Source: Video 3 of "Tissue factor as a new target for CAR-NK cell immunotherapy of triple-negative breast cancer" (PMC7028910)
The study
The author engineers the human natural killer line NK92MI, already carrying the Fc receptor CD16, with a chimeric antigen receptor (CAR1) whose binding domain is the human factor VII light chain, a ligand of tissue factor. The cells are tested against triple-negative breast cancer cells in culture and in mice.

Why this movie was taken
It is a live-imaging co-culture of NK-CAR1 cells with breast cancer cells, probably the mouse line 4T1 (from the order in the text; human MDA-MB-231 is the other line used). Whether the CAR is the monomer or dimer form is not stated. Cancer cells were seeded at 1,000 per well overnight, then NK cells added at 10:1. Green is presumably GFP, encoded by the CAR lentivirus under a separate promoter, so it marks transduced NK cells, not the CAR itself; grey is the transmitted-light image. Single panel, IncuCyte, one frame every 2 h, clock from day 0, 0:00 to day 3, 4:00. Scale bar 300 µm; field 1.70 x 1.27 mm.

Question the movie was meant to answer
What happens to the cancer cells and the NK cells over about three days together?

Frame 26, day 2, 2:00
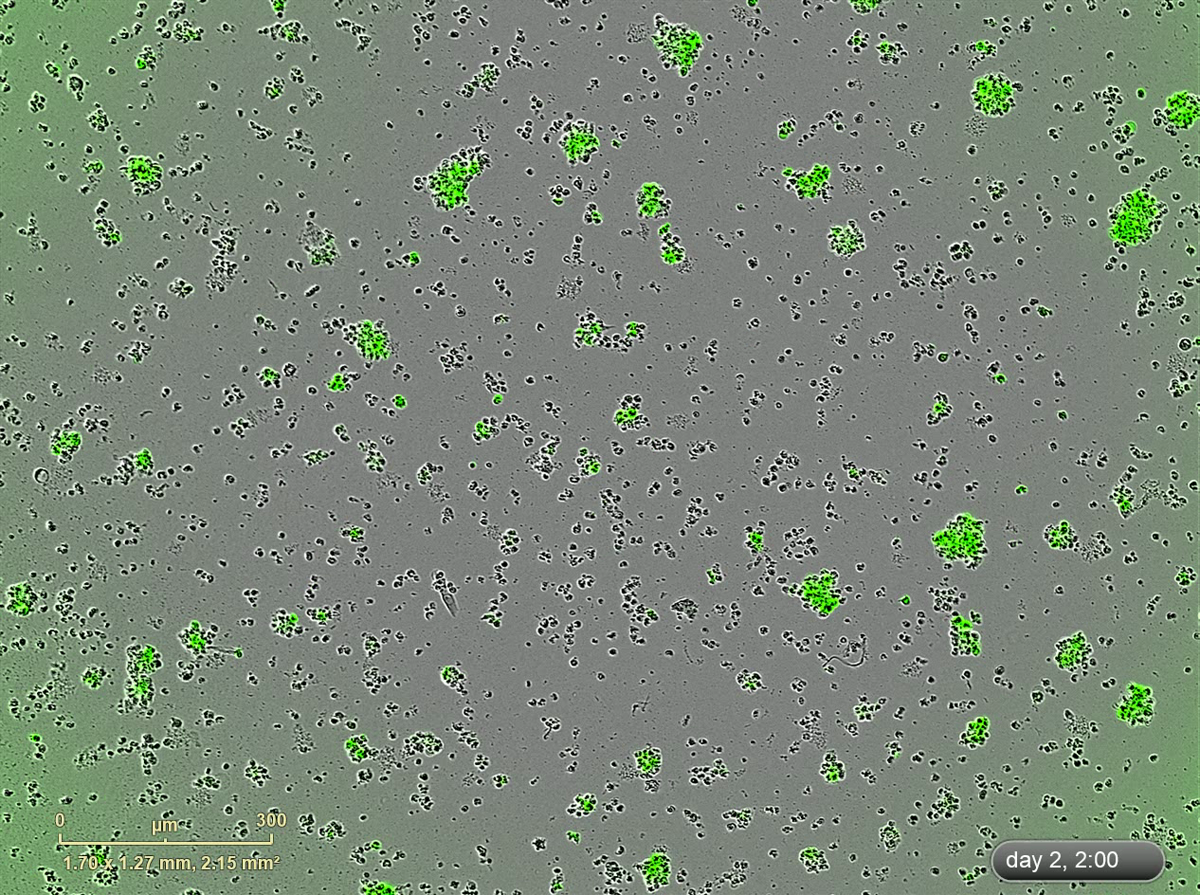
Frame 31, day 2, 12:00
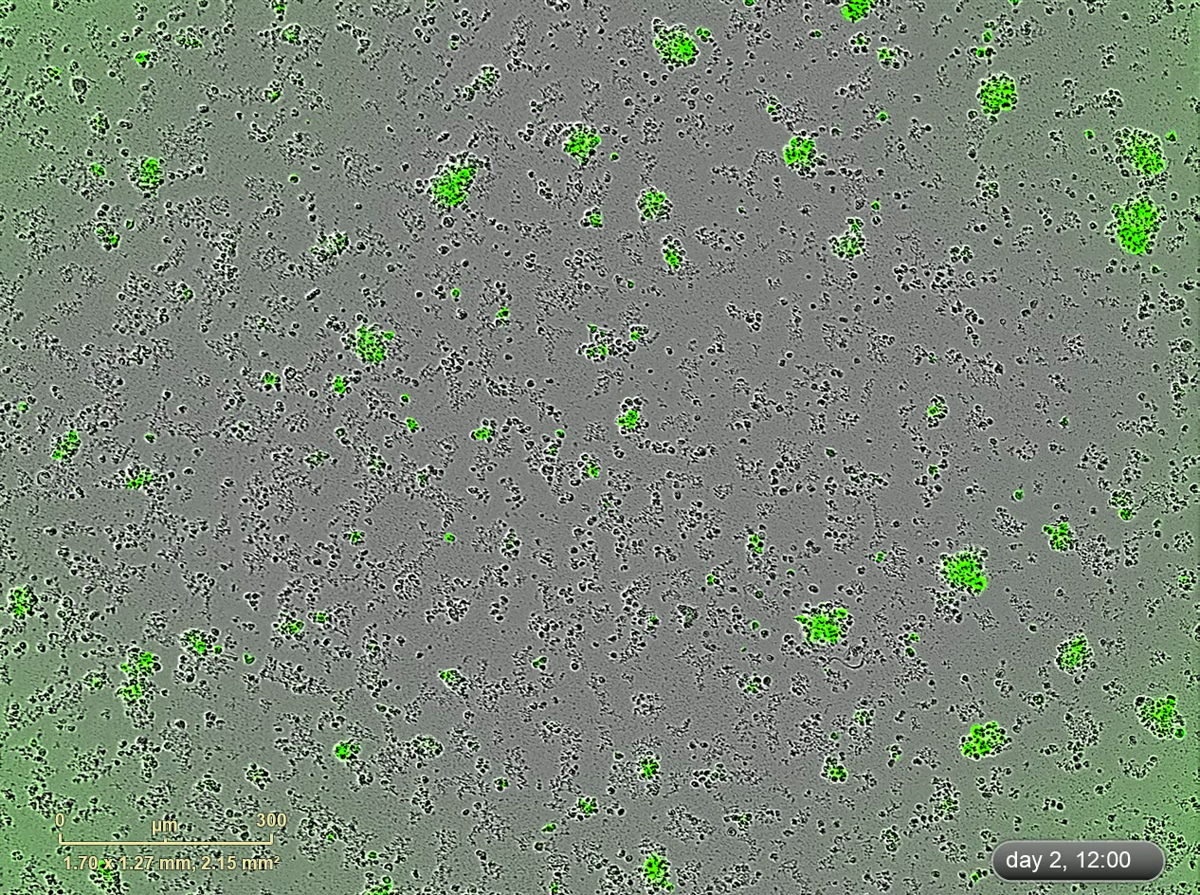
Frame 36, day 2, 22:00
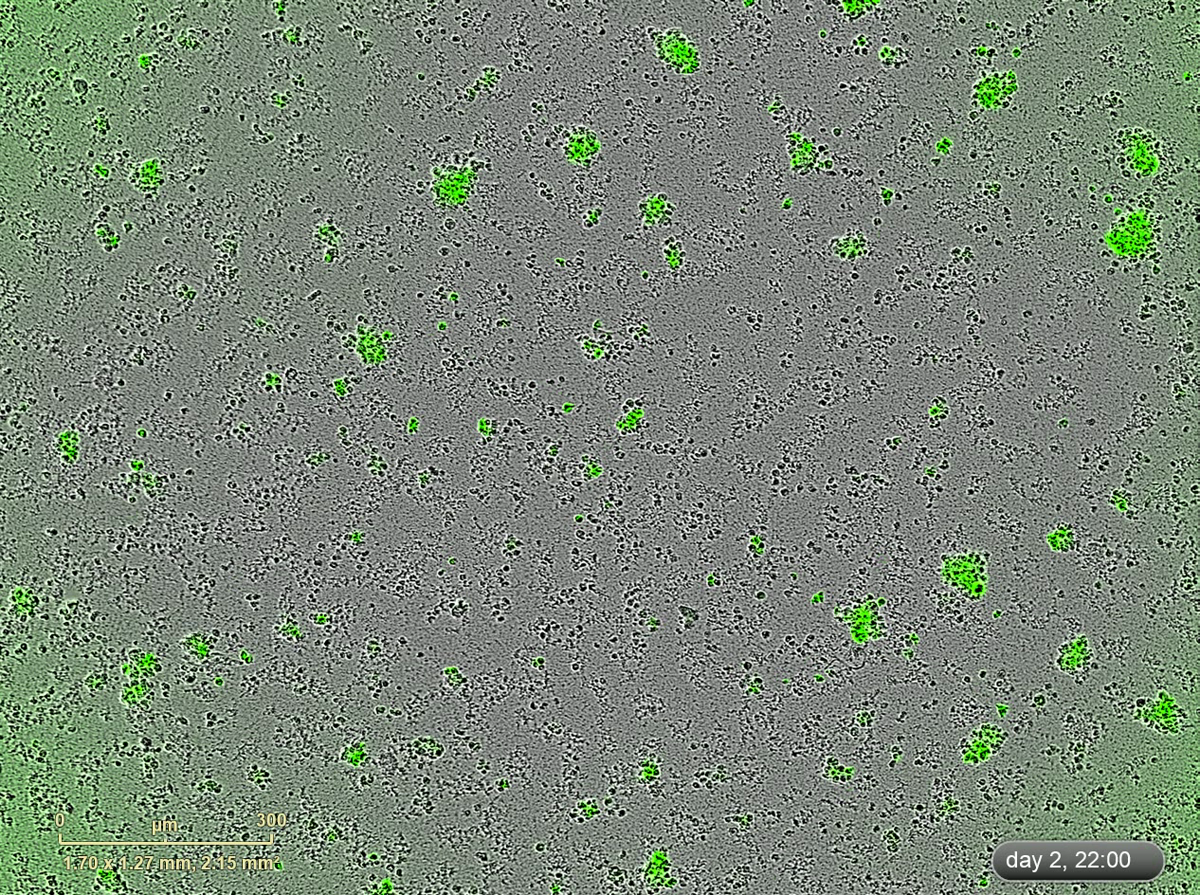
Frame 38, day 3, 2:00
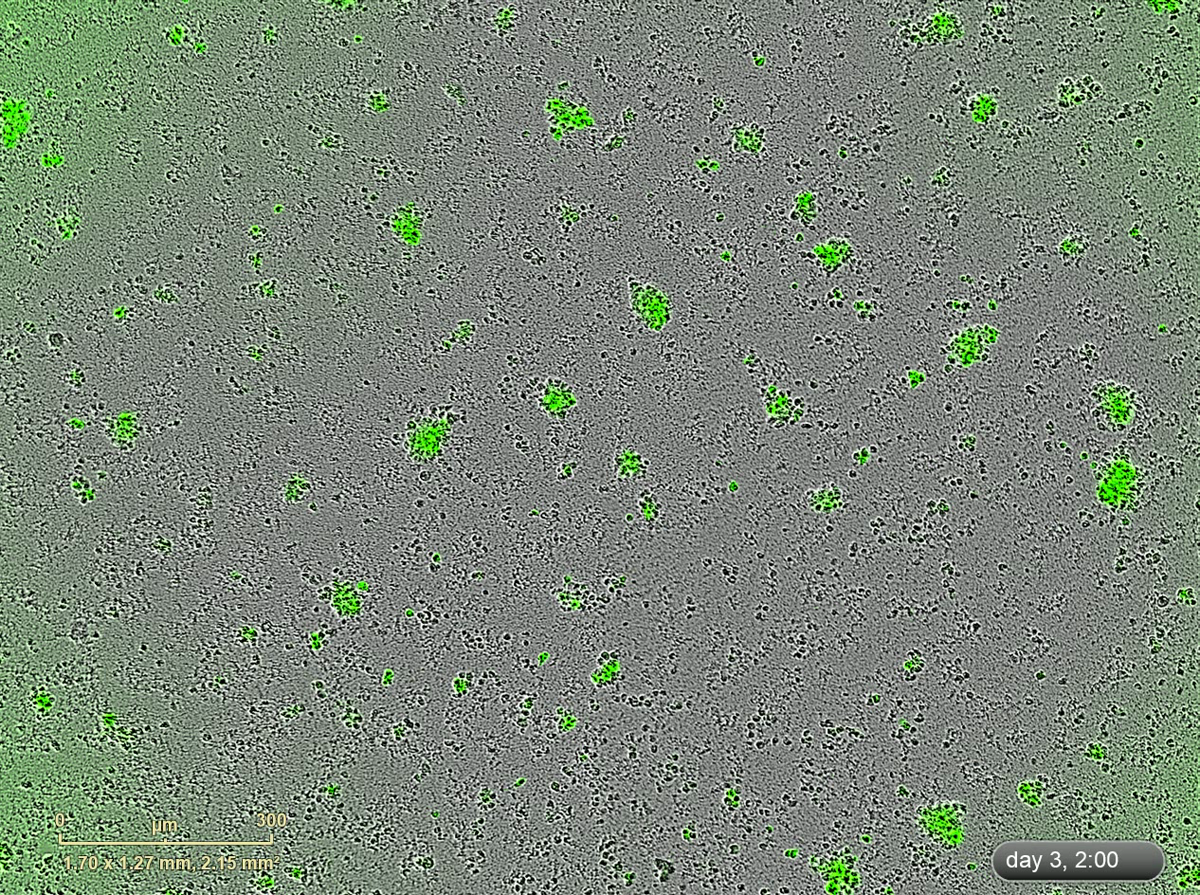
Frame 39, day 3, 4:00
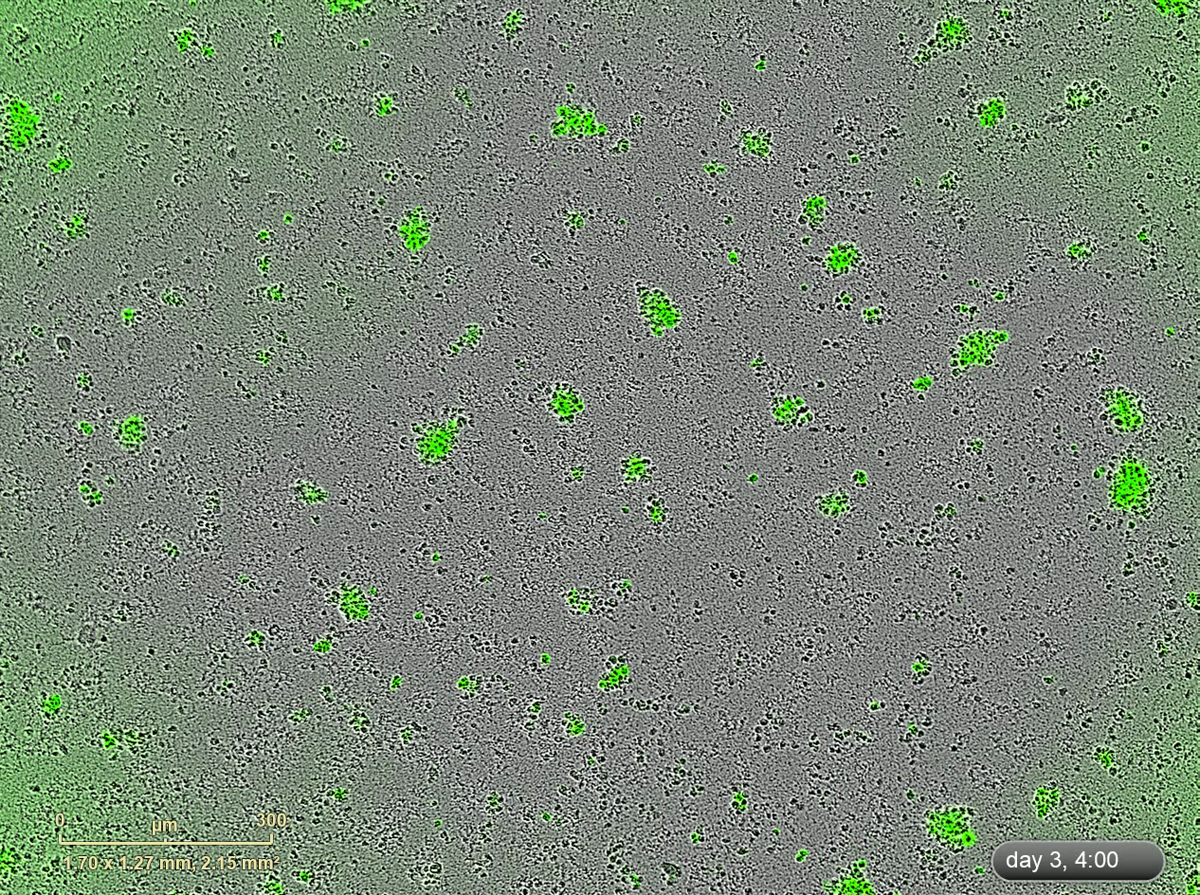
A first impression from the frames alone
A lawn of fine particles fills the culture on days 2-3, with a left-to-right delay. Seen: stippling thickens first on the left by about day 2, 6:00-8:00. The right side keeps clear gaps until about 12:00, and the lawn is near-continuous by day 3, 0:00, then levels off. The amount rises far faster than the few tumour cells could supply. Inference: a multiplying contaminant is most likely. It would confound any late reading of tumour clearance or NK health. The gradient could be local seeding, a moving front, focus tilt or uneven settling. The background does not mention it.

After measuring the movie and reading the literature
Apparent bacteria overgrow a cancer-killing movie and its control
In two of four films, both of mouse breast cancer cells with natural killer cells, rod-like microbes appear to form small colonies around day 1, fade, and then carpet the dish by about day 3, while the two films with human cancer cells show no such carpet.

No stain, culture, sequence or replicate well is available, so the identity of the particles is inferred from shape and growth. On that basis, 2 of 4 filmed wells look contaminated with microbes, most likely rod-shaped bacteria.

In Video 3, specks between NK cells rise from about 1,800 per mm2 at frame 23 to about 21,000 at frame 34, then level off near the image's resolution limit. The left third reaches a fixed density about 4 h before the right, and the bottom leads the top. Excess density rises 3.7 doublings in 6 h on the left and 4.1 in 10 h on the right, with uneven steps.

The stronger evidence lies a day earlier, in frames the first reader did not list. At frame 10 a few rod-like marks sit beside an NK cell; by frame 14 they are a crowded round patch. All 3 patches I measured gained specks to frames 13-14 and then lost them, though none returned fully to baseline. Growth in place followed by fading is hard to get from debris, settling or focus drift. The lawn is thus a second wave.

Video 4, GFP-NK with the same 4T1 target, has similar patches by eye, a smaller bump at the same frame 14 (+23%), and a lawn from about 67-68 h with no sideways delay. One of its patches is already large at frame 8. Videos 1 and 2, with MDA-MB-231, have no such rise. The split, 2 of 2 against 0 of 2, hints at the 4T1 cells, their medium or handling, but four wells cannot establish a source.

Why the first wave fades is untested. Antibiotic action, dispersal and NK killing all have published precedents. Specks in a nearby gap increase as patches peak, which suits dispersal; most patches I examined have a cell at the edge, so NK killing cannot be dismissed.

The paper presents Videos 3 and 4 as killing and no killing of 4T1 and does not mention microbes. Fig. 3 comes from separate release assays, which these films neither support nor undermine. Few spread tumour cells are visible in one Video 3 crop before the lawn, and tumour cells persist in Video 4, so the lawn alone does not explain the contrast; I did not count tumour cells. Still, patches are present by about 14-20 h in both films, so neither is a clean test of killing.

Verdict: observation confirmed, contamination supported, cause and source open. It is a technical fault, not new biology.

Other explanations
1. Debris from dying tumour or NK cells: about 2%. For: NK cells shed specks; baselines in Videos 2 and 4 are high. Against: patches grow in place then fade, and density rises about 11-fold in 22 h; Video 1 (CAR-NK with tumour cells, 3 days) falls from about 1,400 to 1,034/mm2.
2. Focus drift or processing change: about 1%. Against: patches sit beside sharp, unchanged NK cells; Video 1 has the same jumps and no rise. The focus metric itself is too clipped to decide.
3. Precipitate or crystals: about 1%. Against: patches shrink after growing; the paper states one assay medium for all wells.
4. Settling: below 1%. Against: onset at about 50 h in one well and 66 h in the other, after a clear background.
5. Yeast or another microbe, within the contamination reading: about 5%. Marks are much smaller than NK cells and often elongated, without visible buds or hyphae; shape is near the pixel limit.
For fading of the first wave, NK killing stays open: most patches I looked at closely have a cell at the edge, and I did not measure distance to NK cells. That fading is also seen with GFP-NK does not exclude it, since those are NK cells too.

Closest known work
PMC7028910 (opened, source): same movies; does not mention the particles.
PMC8903247 (opened, passages; nearest): human NK cells, including the YT line, kill extracellular Pseudomonas aeruginosa on contact. Same: NK cells with extracellular rods in live imaging. Differs: deliberate infection, known strain, death within minutes; here accidental, unidentified, and killing by NK cells is untested.
PMC10333910 (opened, passages): beta-lactams give a transient biomass rise before decline. Same: rise then fall. Differs: known drug; here drug exposure is unknown and filamentation unresolved.
PMC8445170 (opened, passages): lactate-triggered, density-dependent, synchronised dispersal of meningococcal microcolonies. Same: patches break up together. Differs: a coccus, within about 1 h.
PMC10128016 (abstract only): survival by collective antibiotic degradation.
PMC12384153, PMC10580871 (abstracts only): detecting microbial contamination in T-cell therapy cultures, by other methods.
Left as new: only that these two published films appear contaminated; the search for a correction was a single query.

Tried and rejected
A first automatic patch detector found nothing even where patches are visible; that null was discarded. A second marked 2, 9 and 12 patches in Video 3 at frames 12-14 and none at 15-29, but missed visible fading patches, and fired on tumour sheets in Videos 2 and 4. So there is no valid patch count for Videos 2 and 4. Local texture rises in Video 2 after frame 25, which speaks against a clean control until seen to be a field jump onto a tumour sheet; mean speck density outside cells there goes 4,129 to 4,548 and then down to about 3,040. The plate shift at frames 25-26 coincides with the start of Video 3's lawn, so a trigger by handling is not fully excluded, but Video 1 has the same shift and no lawn, and Video 4's lawn starts later. Bright GFP area falls in Video 3 and in clean Video 1, so no effect of microbes on NK cells is claimed. Tumour cells were not counted. A statement in my first draft that patches away from NK cells also regress was not measured and is withdrawn.

